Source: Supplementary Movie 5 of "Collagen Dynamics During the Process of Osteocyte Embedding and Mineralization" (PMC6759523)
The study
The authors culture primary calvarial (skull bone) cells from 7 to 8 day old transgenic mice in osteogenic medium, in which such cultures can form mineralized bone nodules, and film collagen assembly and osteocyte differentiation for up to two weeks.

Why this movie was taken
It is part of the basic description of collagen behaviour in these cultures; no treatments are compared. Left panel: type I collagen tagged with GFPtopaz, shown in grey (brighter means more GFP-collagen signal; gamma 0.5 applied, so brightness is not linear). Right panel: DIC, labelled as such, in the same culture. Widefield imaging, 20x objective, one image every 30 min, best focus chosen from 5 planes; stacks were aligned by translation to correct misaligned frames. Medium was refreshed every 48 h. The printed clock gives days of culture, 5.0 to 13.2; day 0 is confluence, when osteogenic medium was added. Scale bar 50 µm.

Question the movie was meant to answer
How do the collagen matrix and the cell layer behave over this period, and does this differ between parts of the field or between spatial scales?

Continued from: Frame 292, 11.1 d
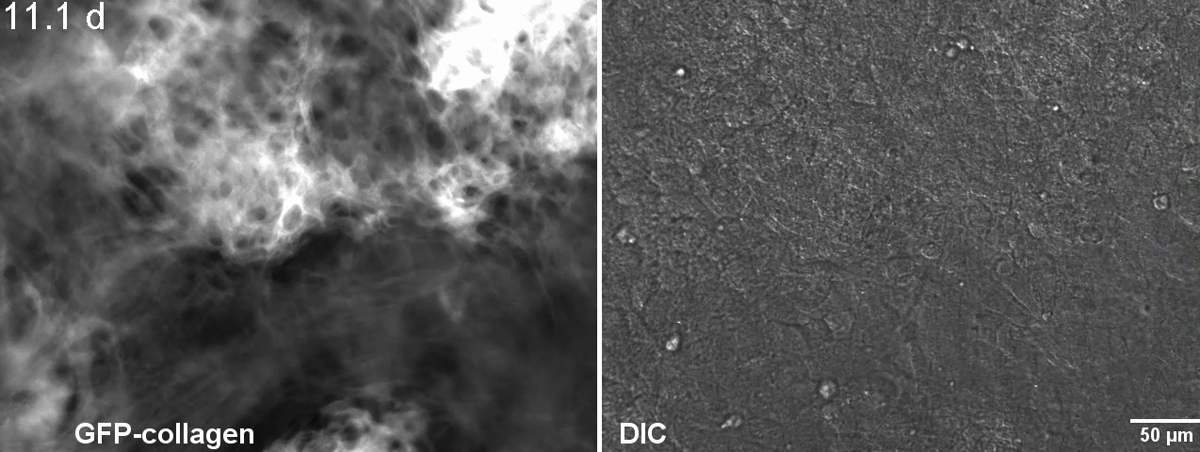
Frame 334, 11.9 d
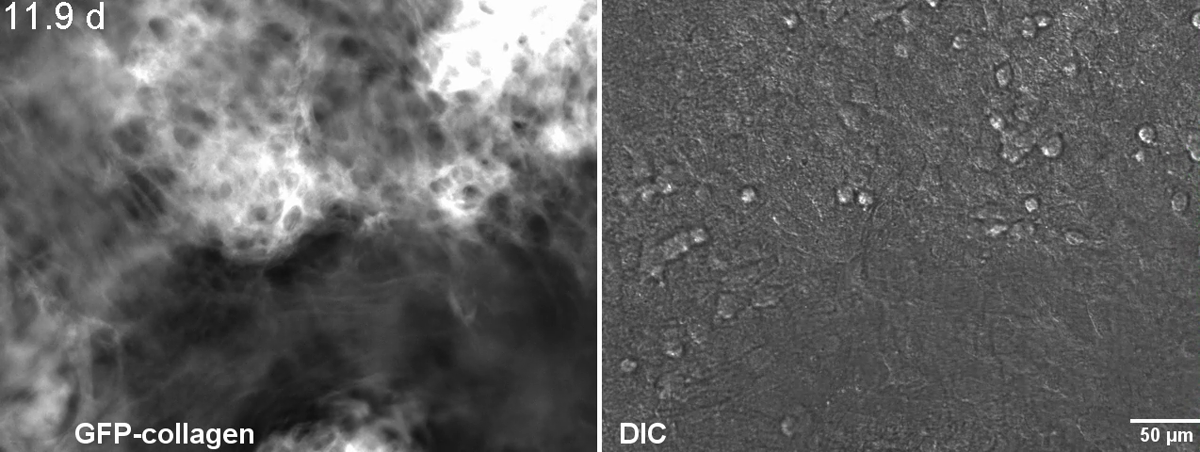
The patches approach each other once more while the osteoblasts reshape openings beside the neighbouring patch. The lowest mesh moves about 6–7 µm toward the main patch, a smaller repeat of its approaches after 7.2 and 9.1 d, each beginning within hours of a probable medium change. Fresh medium may stimulate contraction of the layer; in fibroblasts, lysophosphatidic acid does this (PMC8191289), but no contractile signal is reported here.

On the neighbouring patch's outer side, a cell-sized dark gap emerges from about 11.3 d, then widens and rounds up to roughly 20 µm by 11.9 d. Above the mesh, another dark opening fades after 11.5 d. These opposite changes, with the compartments between them still in place, suggest local displacement of fibrils around one cell and collagen veiling another, though focus may contribute to the fading. The bright-walled pocket persists.

In DIC, rounded cells are sparse at 11.2 d, peak near 11.6 d and have thinned out by 11.9 d, leaving the collagen-poor zone almost bare. Elongated groups along the left hold their positions for about nine hours, so these cells are probably attached. Over the main patch, one rounded cell becomes two-lobed near 11.6 d and its halves separate over the next several hours. This could be a division, or two overlapping cells parting. A similar pulse of rounding followed the reset near 8.9 d.

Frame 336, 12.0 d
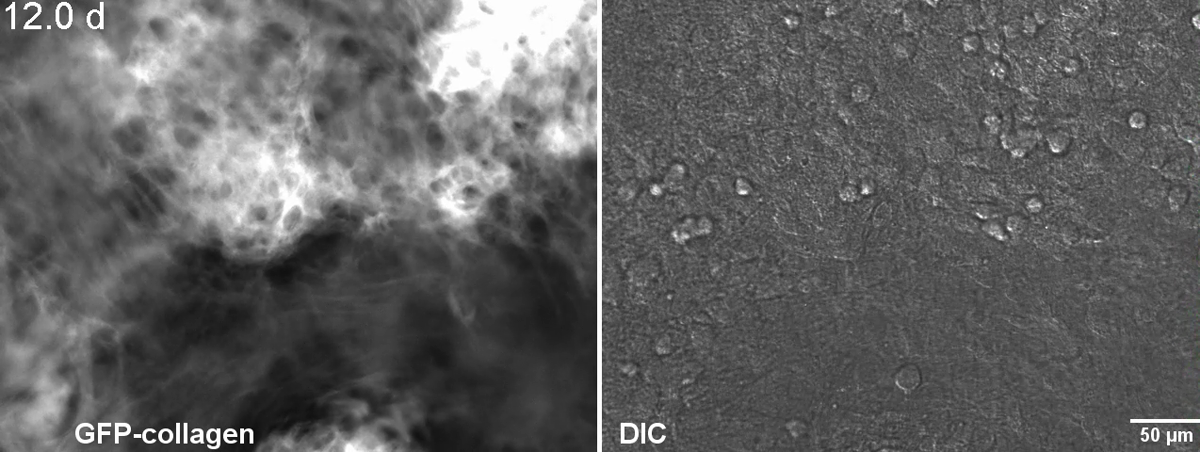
The matrix holds still through this hour while several cells above it round up. The bright-walled pocket, the strands in the elongated gap and the recently opened gap beside the neighbouring patch all keep their shapes, so that gap's widening has slowed or stopped.

On the left, the upper elongated group draws in to a compact, lobed cluster within half an hour, close to where it lay, while the lower groups become less distinct. Over the main patch, a faint angular outline becomes a distinct round cell, about 15 µm wide, in the second half hour. Rounding in place fits attached cells losing their spread shape, as before division or detachment, and suggests that rounded cells need not all arrive from elsewhere, although focus may sharpen some outlines.

A smooth round body also appears in the nearly bare collagen-poor zone in the last half hour, by settling or by rounding of a flat cell. No division is visible.

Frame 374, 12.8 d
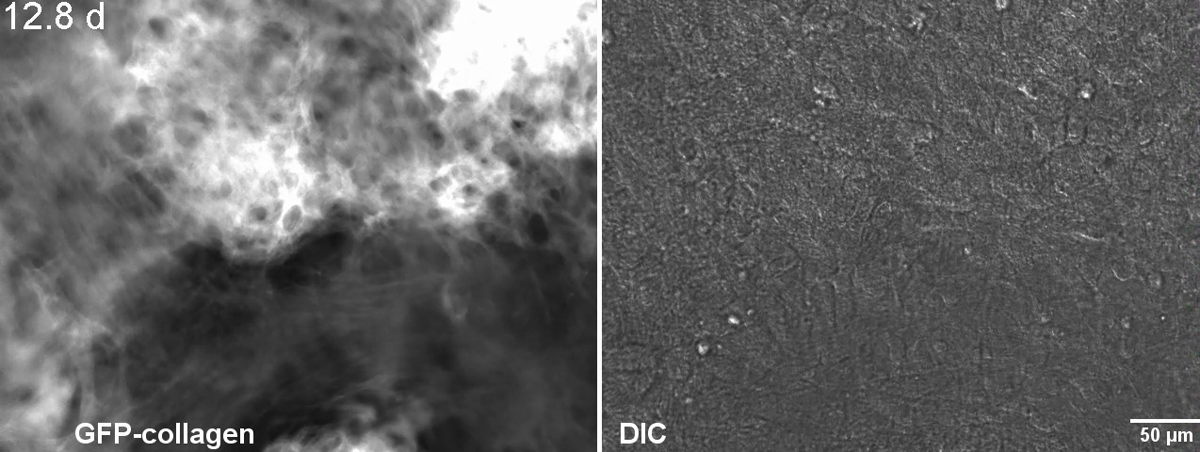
The osteoblasts may be carrying enclosure into the dark border below the main patch while the older scaffold holds. From about 12.4 d, the dark strip under the bright-walled pocket becomes a broader, clearly rimmed oval, and rounded, greyer gaps beside it gain outlines by 12.8 d. This resembles the earlier honeycomb stage, with fibres probably gathering around cells or cell-sized spaces. Over the same period, however, the lowest mesh retreats about 5 µm and the layer between it and the main patch lengthens, so stretching could also widen the strip. Sharper focus may contribute, but the pocket stays crisp throughout. Collagen around the pocket brightens modestly after 12.5 d, consistent with further deposition, while the elongated gap's strands become less distinct by the end.

Rounded cells decline in steps over about 18 hours, leaving mostly small refractile bodies. The round cells newly seen over the main patch and in the collagen-poor zone are already gone by 12.1 d, and the left-hand cluster has broken apart. Cells may respread, detach or die; none is resolved. This loss is gradual and coincides with the patches moving apart, as it did after 9.9 d, so it resembles relaxation more than a washout. Mineral is still not evident.

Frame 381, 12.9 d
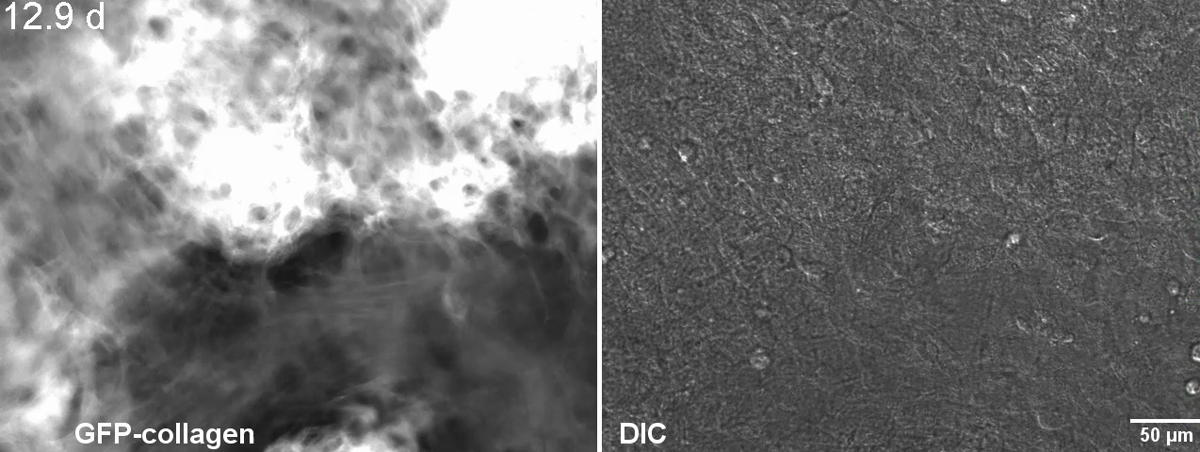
The culture passes through about three quiet hours and then an abrupt reset that probably marks a medium change. Until the final half hour the honeycomb gaps, bright-walled pocket and lower border hold still, and one refractile body over the upper part of the layer and another in the lower left barely move. Then both vanish, and round bodies appear elsewhere, including near the boundary and at the right edge of the collagen-poor zone, as if loose cells had been washed away and redistributed.

GFP-collagen brightens by about 60% everywhere in the same step, in sparse and dense matrix alike, without the gaps shifting, so this is not new matrix. A smaller jump accompanied the reset near 11.0 d, nearly 48 hours earlier, so the handling of the culture is probably involved. Illumination may have changed: the whole field also dimmed by about 17% and mostly recovered early in this interval with no disturbance of the cells. Alternatively, fresh medium could raise the signal through pH, although a related yellow protein, EYFP, is stable from pH 7.4 to 10 and dims only below that (PMC2672938), so the spent medium would have to be distinctly acidic. Saturation temporarily hides fine strands within the main patch.

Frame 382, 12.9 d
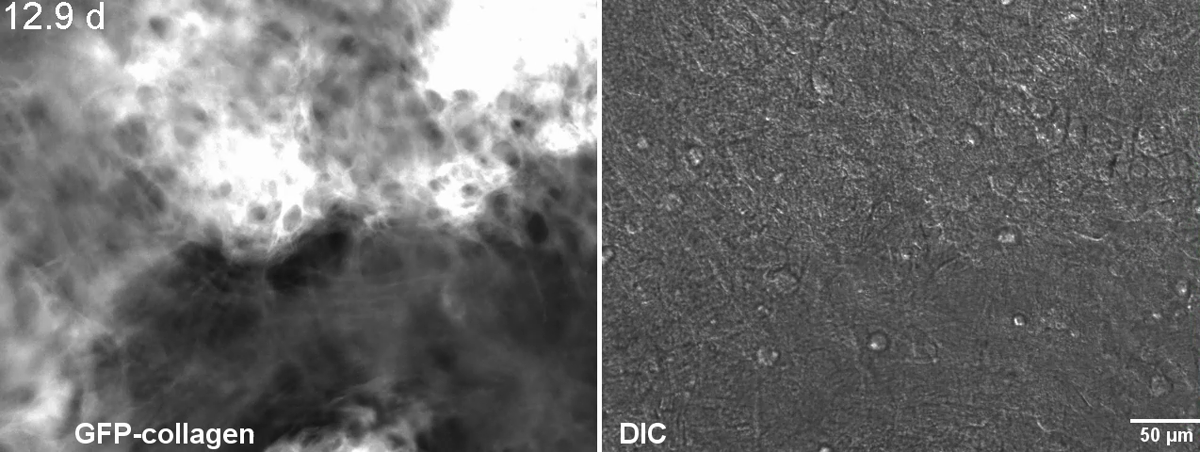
The GFP-collagen signal falls by roughly a quarter within this step while the scaffold stays in place, so most of the preceding brightening was short-lived and not a burst of matrix; the signal still exceeds its earlier level. The bright-walled pocket, the oval gap beside it and the elongated gap to their left keep their positions and shapes, and some walls and small gaps hidden by saturation reappear where they were. Loss of collagen this fast, with no movement of its walls, is very unlikely. A rise and fall around a reset also occurred near 11.0 d. The fall is the same in sparse and dense matrix, as a lamp or exposure change would produce. Re-equilibration of fresh medium with the incubator's CO2 is another possibility if the fluorophore is in a pH-sensitive range, but pH was not measured here.

The loose cells are still settling. Two round bodies newly appear in the collagen-poor zone and those near the right edge regroup, while one near the boundary and another in the lower left shift only about 5 µm.

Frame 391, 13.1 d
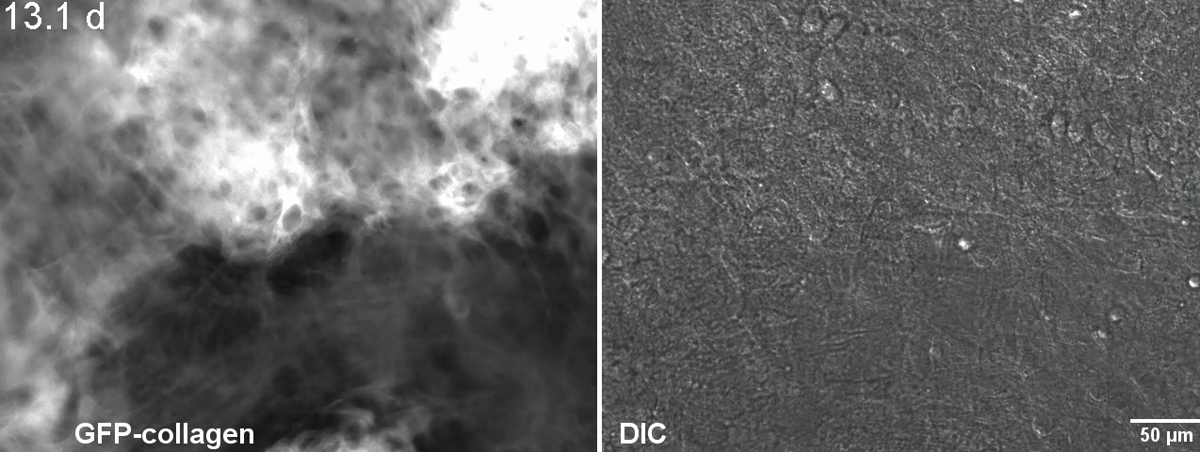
The GFP-collagen signal keeps sinking in small steps over about four hours while the scaffold holds still, so reporter brightness is changing without collagen being moved. It ends close to its level before the reset. The bright-walled pocket, the oval gap beside it and the neighbouring mesh's compartments stay in register. Those compartments grow clearer mainly because saturation recedes, not because cells have built new walls. Slow re-acidification of fresh medium by CO2 and cell metabolism could explain this tail, with lamp drift or photobleaching as alternatives. The lowest mesh continues to edge away from the main patch by a micrometre or so, slower than its spread over the previous day.

The loose cells thin out gradually. The round body in the middle of the collagen-poor zone is lost within the first hour or so, and those on the left fade over the next few. A refractile body near the boundary travels about 30 µm over the first few hours, then only jitters; it ends smaller and brighter, perhaps rounding up or dying. Round outlines appear over the upper main patch in the last half hour, by arrival, rounding or focus. Mineral is still not evident.

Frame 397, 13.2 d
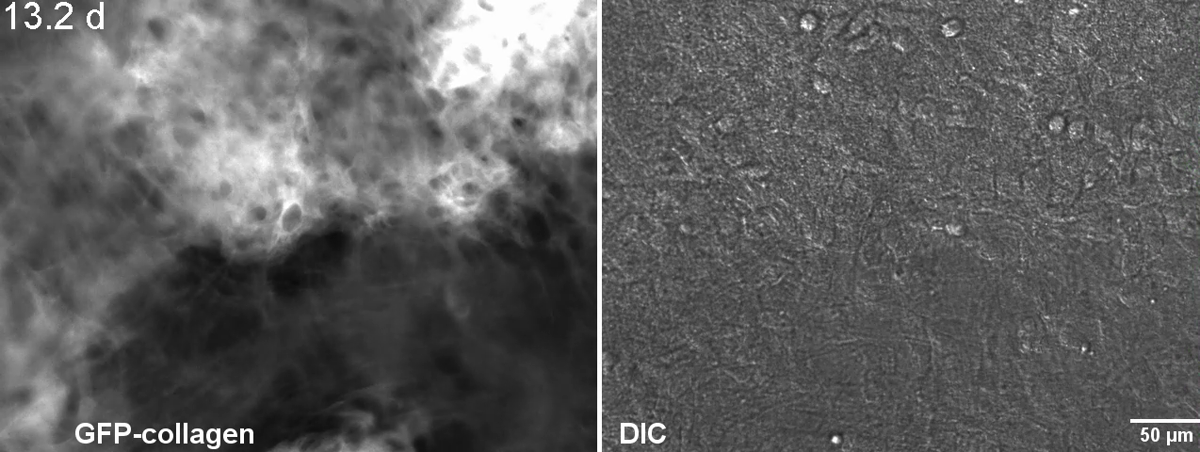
Cells over the collagen-rich areas begin to round up again while the matrix beneath them stays fixed. Faint outlines in the upper part of the layer become distinct round bodies almost where they lay, including a pair close to the neighbouring patch, and another appears near the top edge in the second half of these three hours. This favours rounding in place, although focus may sharpen them. It comes about 0.3 d after the probable medium change, resembling the start of earlier pulses, but the film ends before any peak and no division is seen.

The bright-walled pocket and nearby gaps hold their shapes as the GFP-collagen signal drops in two abrupt steps of about 15%, at the start and end of the interval, and finishes roughly a quarter below its level before the medium change. Each step dims sparse and dense matrix almost equally within half an hour. Simple pH recovery should not carry the signal below its starting level, so illumination now looks the better explanation, and matrix loss is unlikely. The refractile body at the boundary shifts about 13 µm and becomes irregular and duller, weakening my suggestion that it was rounding up.

The culture thus ends with a persistent scaffold, locally reworked margins, patches that have moved together and apart, and mobile cells above. Mineral is still not evident.

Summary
Osteoblast-lineage cells secrete type I collagen, which assembles outside them and can then be pulled and bundled by the cells. At 5.0 d, GFP-collagen formed separate patches of fine mesh. By about 6–7 d, thick walls surrounded cell-sized gaps, and strands were linking the main patch to its neighbour. A pocket formed by 5.4 d remained recognisable to 13.2 d. From about 7 d the main scaffold kept its internal plan while cells reworked its interior and margins: the neighbouring mesh compacted at 7.2–7.6 d, parallel strands divided an elongated gap by 9.6 d, and new rimmed gaps appeared along the lower border at 12.4–12.8 d. Meanwhile whole patches moved relative to one another: the lowest mesh repeatedly approached the main patch and withdrew. Haze increasingly softened the small gaps, probably from collagen at other heights with some focus change. Rounded cells above the matrix appeared, moved and vanished within hours. Enclosure resembles the geometry of osteocyte embedding, but neither osteocyte differentiation nor mineral was demonstrated.

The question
Behaviour differs between regions: collagen thickens over existing patches, while the central zone below them remains collagen-poor (compare 5.0, 7.8, 10.1 and 13.2 d). It also differs by scale. At the tissue scale, patches move as units. The lowest mesh comes nearly 20 µm closer to the main patch between 7.1 and 8.0 d, withdraws about 9 µm by 9.0 d, approaches 12 µm by 10.1 d, withdraws 7 µm by 11.1 d, approaches 7 µm by 12.1 d and withdraws again by 13.2 d, whereas the neighbouring mesh stays within about 2 µm of its distance from the bright-walled pocket. The meshes carry their gap patterns with them, so this is displacement and not growth. At the cell scale, walls and pockets persist for days, individual strands at gaps and margins rearrange over hours to days, and loose cells move between half-hour images. Alignment removed shared translation, so only relative motion can be judged. Widefield haze and saturation obscure slow deposition, and DIC does not follow the flat cells within the matrix.

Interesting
First, the patches draw together and apart with a period of about two days, and rounded cells come and go with them. Abrupt resets of the loose cells near 6.9, 8.9, 11.0 and 12.9 d are about 48 hours apart, matching the medium changes. The lowest mesh starts to approach within hours of each of the first three, as rounded cells increase, then drifts away. I am confident of the rhythm, less so of its cause. Fresh medium could trigger actomyosin contraction, as lysophosphatidic acid does in fibroblasts (PMC8191289), and rounding or division might accompany it. Shifted medium changes, a Rho-kinase or myosin inhibitor and nuclear reporters would test this.

Second, the collagen-poor zone persists beside dense matrix for eight days although the tissue around it moves. Neighbouring cells may differ in maturity or secretion. The boundary is certain, its cause is not; live osteoblast reporters and procollagen staining could test this.

Third, GFP-collagen brightens abruptly with the resets, most strongly near 11.0 and 12.9 d (about 30% and 60%), without its walls moving, then dims. Brightness therefore does not simply measure collagen. The signal also dips and recovers at other times, and it ends below its level before the last reset, which favours illumination. In the first movie of the series, from a similar culture, steps about 48 hours apart are mostly falls. A pH effect remains possible if spent medium is acidic, since the related protein EYFP dims only below pH 7.4 (PMC2672938). A fluorescence reference and pH logging would separate these.

